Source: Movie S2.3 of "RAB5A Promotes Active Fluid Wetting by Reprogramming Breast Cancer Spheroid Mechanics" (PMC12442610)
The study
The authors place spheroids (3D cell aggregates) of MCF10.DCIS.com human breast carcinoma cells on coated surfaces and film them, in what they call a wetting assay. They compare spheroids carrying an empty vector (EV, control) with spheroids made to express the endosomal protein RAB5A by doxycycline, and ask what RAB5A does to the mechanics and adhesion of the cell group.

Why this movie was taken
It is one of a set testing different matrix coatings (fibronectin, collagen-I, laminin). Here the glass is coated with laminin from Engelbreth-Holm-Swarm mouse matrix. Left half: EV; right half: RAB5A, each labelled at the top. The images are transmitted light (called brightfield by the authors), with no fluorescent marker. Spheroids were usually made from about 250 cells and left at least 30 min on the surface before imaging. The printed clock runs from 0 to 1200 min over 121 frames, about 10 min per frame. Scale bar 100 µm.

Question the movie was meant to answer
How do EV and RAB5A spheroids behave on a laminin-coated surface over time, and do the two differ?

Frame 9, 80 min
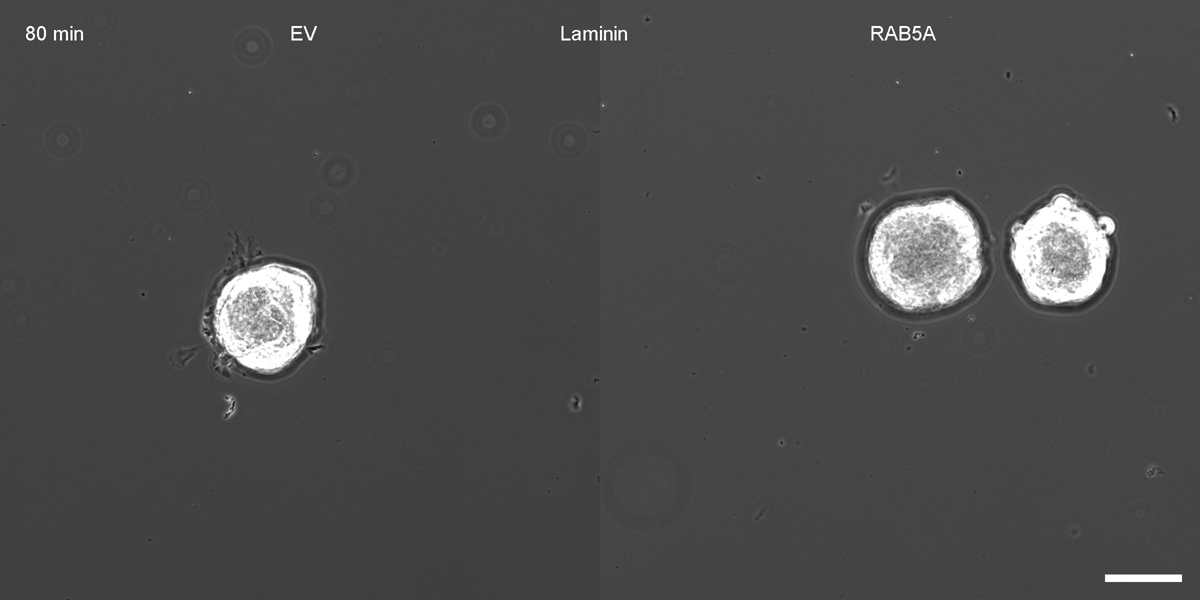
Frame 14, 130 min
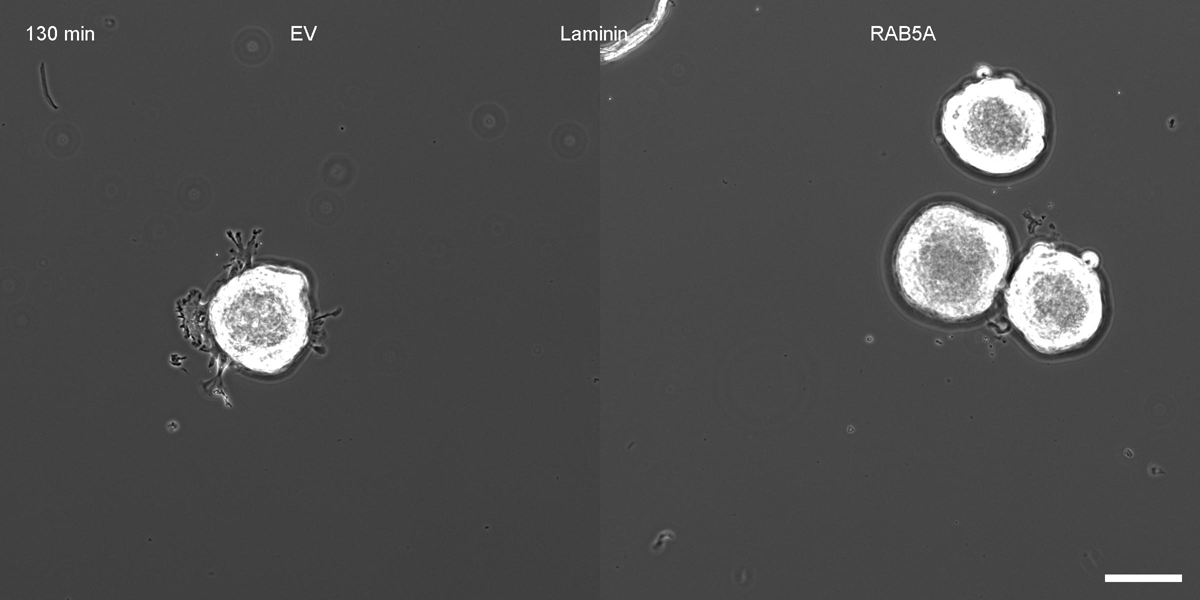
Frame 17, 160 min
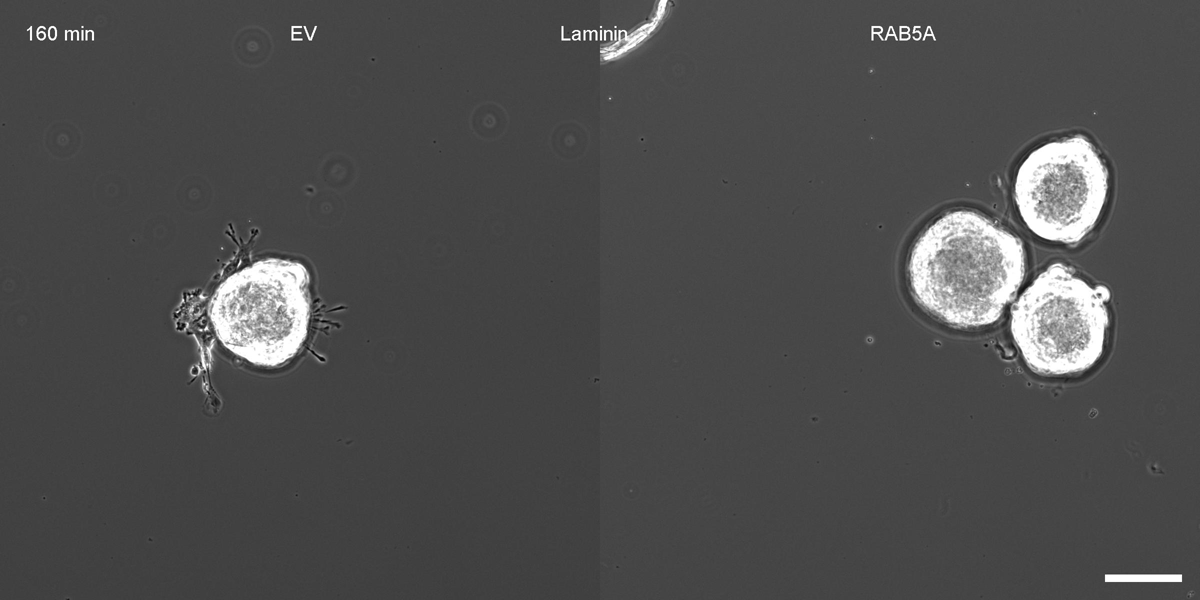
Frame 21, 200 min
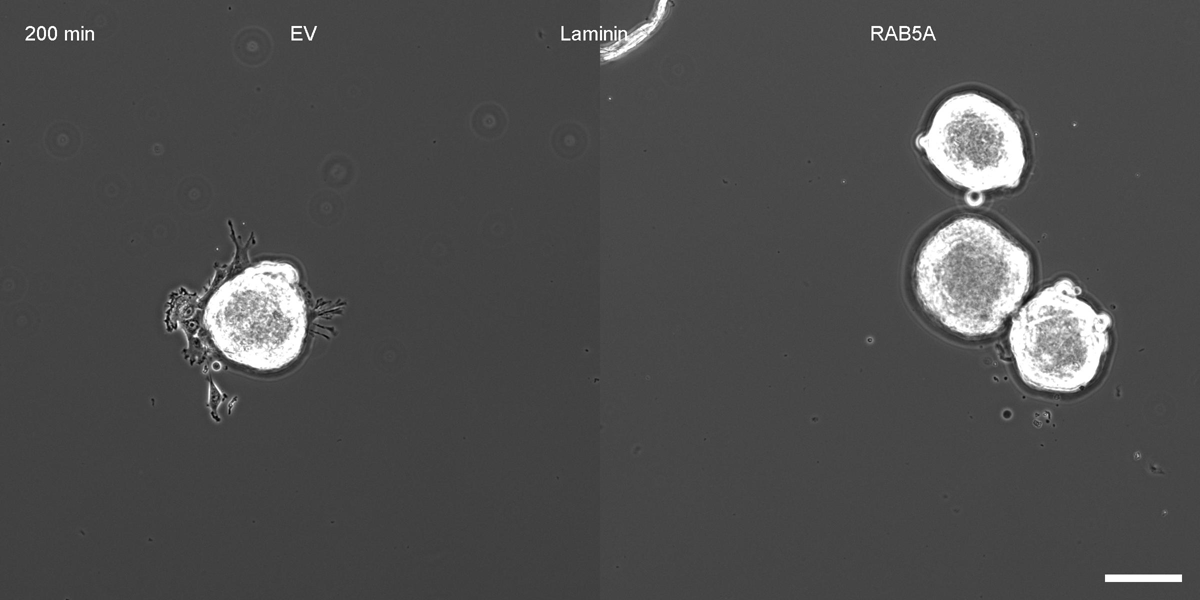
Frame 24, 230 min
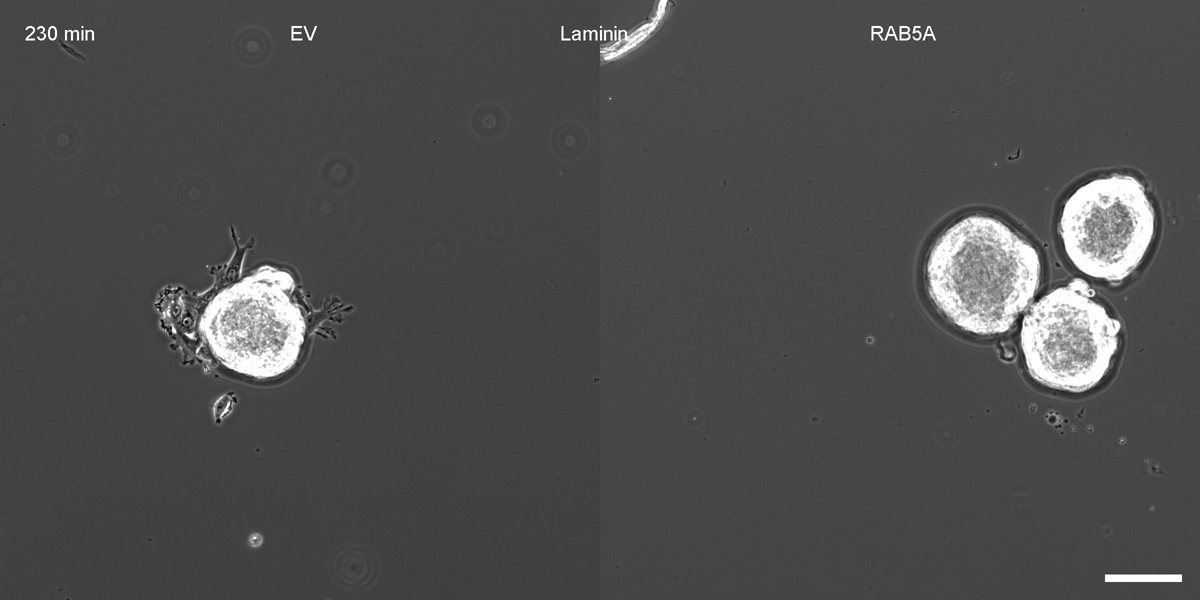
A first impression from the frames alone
Bead-to-bead contact does not lead to fusion in about 18 h, but substrate-borne fronts join within about an hour. Seen: the small partner touches the large spheroid from about 90 min to the end, yet keeps a sharp cleft and round body even as the large one flattens. The third spheroid is closely apposed at 410-450 min and leaves again. When the third and large spheroids meet as flat fronts at about 970 min, they share an outer edge by about 1000-1020 min. Established: freely fluid, mutually adhesive aggregates normally round up together over hours. Inference: RAB5A tissue may be fluid only when engaged with laminin, or fusion may need basal, matrix-activated cells because bead surfaces are tense or poorly adhesive. This qualifies a simple reading of RAB5A as making the whole aggregate liquid.

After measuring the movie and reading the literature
Touching tumour spheroids barely fuse; spreading sheets join
In one film, one pair of touching RAB5A breast cancer spheroids stuck at a small patch for 18 hours without rounding up together, while one pair of spreading sheets came to share an outer edge within about an hour, though a line between them remained.

The tests that would settle this are absent: no EV pair, no pair away from matrix, no marker for RAB5A or health. What follows rests on one round-body contact and one sheet contact.

The contrast is real, with two corrections. The partner sticks to the large spheroid at 90 min, and the pair turns through about 65 degrees at nearly constant spacing (146 to about 139 µm), so they are bound. Fusion is not absent but slight: the bridge widens from about 8 to 30-40 µm over ten hours, while stricter thresholds show a stall near 20 µm or even shrinkage. Later the partner keeps a 62-66 µm radius as it moves about 106 µm and the sheet surrounds it. That the sheet carries it is inferred.

The reader's second round-body example fails. At 410-460 min the third spheroid is a loose moving body. Its centre lies 148-158 µm away and the gap reads as background, where the same measurement reads a clear bridge for the partner.

The sheets join fast: fringes touch at about 960-980 min and share an outline by 1000-1030 min. A seam of elongated cells persists to 1200 min, weakening slowly. Whether cells cross it was not tracked. In one of four other movies viewed, two RAB5A sheets also meet, on collagen.

The two contacts are not equal tests of fluidity. Round aggregates merge by surface tension against viscosity; crawling sheets close by protrusion and new junctions (established knowledge, untested here). In the same cell line without RAB5A, a preprint followed fusion to 72 h and found it incomplete in control spheroids. An unfused pair at 18 h is thus not surprising, though this neck is much smaller than that paper's plateau, which counts against mere slowness.

A peculiar partner is a serious rival. It carries blebs and is the only one of three RAB5A spheroids never to spread, although the third, of similar size, does. It may be unhealthy, low in RAB5A or lifted off the glass. A surface coat can also block fusion, as in ovarian spheroids.

Matrix-dependent fluidity is therefore possible but untested. The paper says spheroid viscosity was not fully characterised, and its Figure 2b shows the same three spheroids at 6 h; I found no comment on their contact in the passages read. I found no report of RAB5A spheroid fusion in six searches.

Verdict: a reminder that wetting does not measure fusion, mostly ordinary. The decisive test is EV and RAB5A pairs in suspension, followed for 72 h.

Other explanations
(1) RAB5A tissue is fluid only when matrix-engaged (first reader). FOR: large and third spheroids stay round for hours, then flow after gripping the surface (2 of 3 RAB5A spheroids). AGAINST: one touching pair, no EV or matrix-free pair. The paper reports softer RAB5A spheroids at early wetting, but those are matrix-engaged too, so this does not decide. Probability 0.1. (2) The partner differs: low RAB5A, unhealthy (blebs and beads throughout), or never gripped the glass and was lifted onto the sheet. FOR: it is the 1 of 3 that never spreads, while the third, of similar diameter (about 135 µm), spreads from about 900 min. AGAINST: no direct evidence; no marker. Probability 0.28. (3) A basement-membrane-like coat blocks fusion, as in ovarian spheroids. FOR: known mechanism. AGAINST: the partner adheres; no stain; spheroids about a day old. Probability 0.07. (4) Projection of one body over another without touching: unlikely for the partner, as the pair turns and travels together; for the third spheroid at 410-450 min there is simply no contact seen.

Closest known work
Nearest: PMC11908352 (opened). Same cell line, pairs of spheroids, neck radius followed to 72 h, arrested coalescence in large and control spheroids, faster with IRSp53 loss or EDTA. Left as new: only that one RAB5A pair on laminin stays unfused for 18 h while its large member spreads. PMC8358442 (opened): coated ovarian spheroids do not coalesce; same outcome, other cells, mechanism untested here. PMC7387529 (not opened, abstract only): fusion departs from the liquid-drop model. PMC12442610 (source, opened): wetting only.

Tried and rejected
Third spheroid as a failed fusion: rejected, gap at background level. Liquid-drop fit to neck growth: apparent time constant 152, 471 or 3058 h depending on threshold (r 0.79, 0.44, 0.25), so no viscosity is claimed. Segmentation of the partner after frame 70 failed in a check and was replaced by a ring fit. Complete merging of sheets without boundary: rejected, a seam remains, although its coherence is falling. Numerical comparison with the preprint's fusion rates: dropped, units unclear. Touching pairs or EV pairs elsewhere: none in four movies viewed.

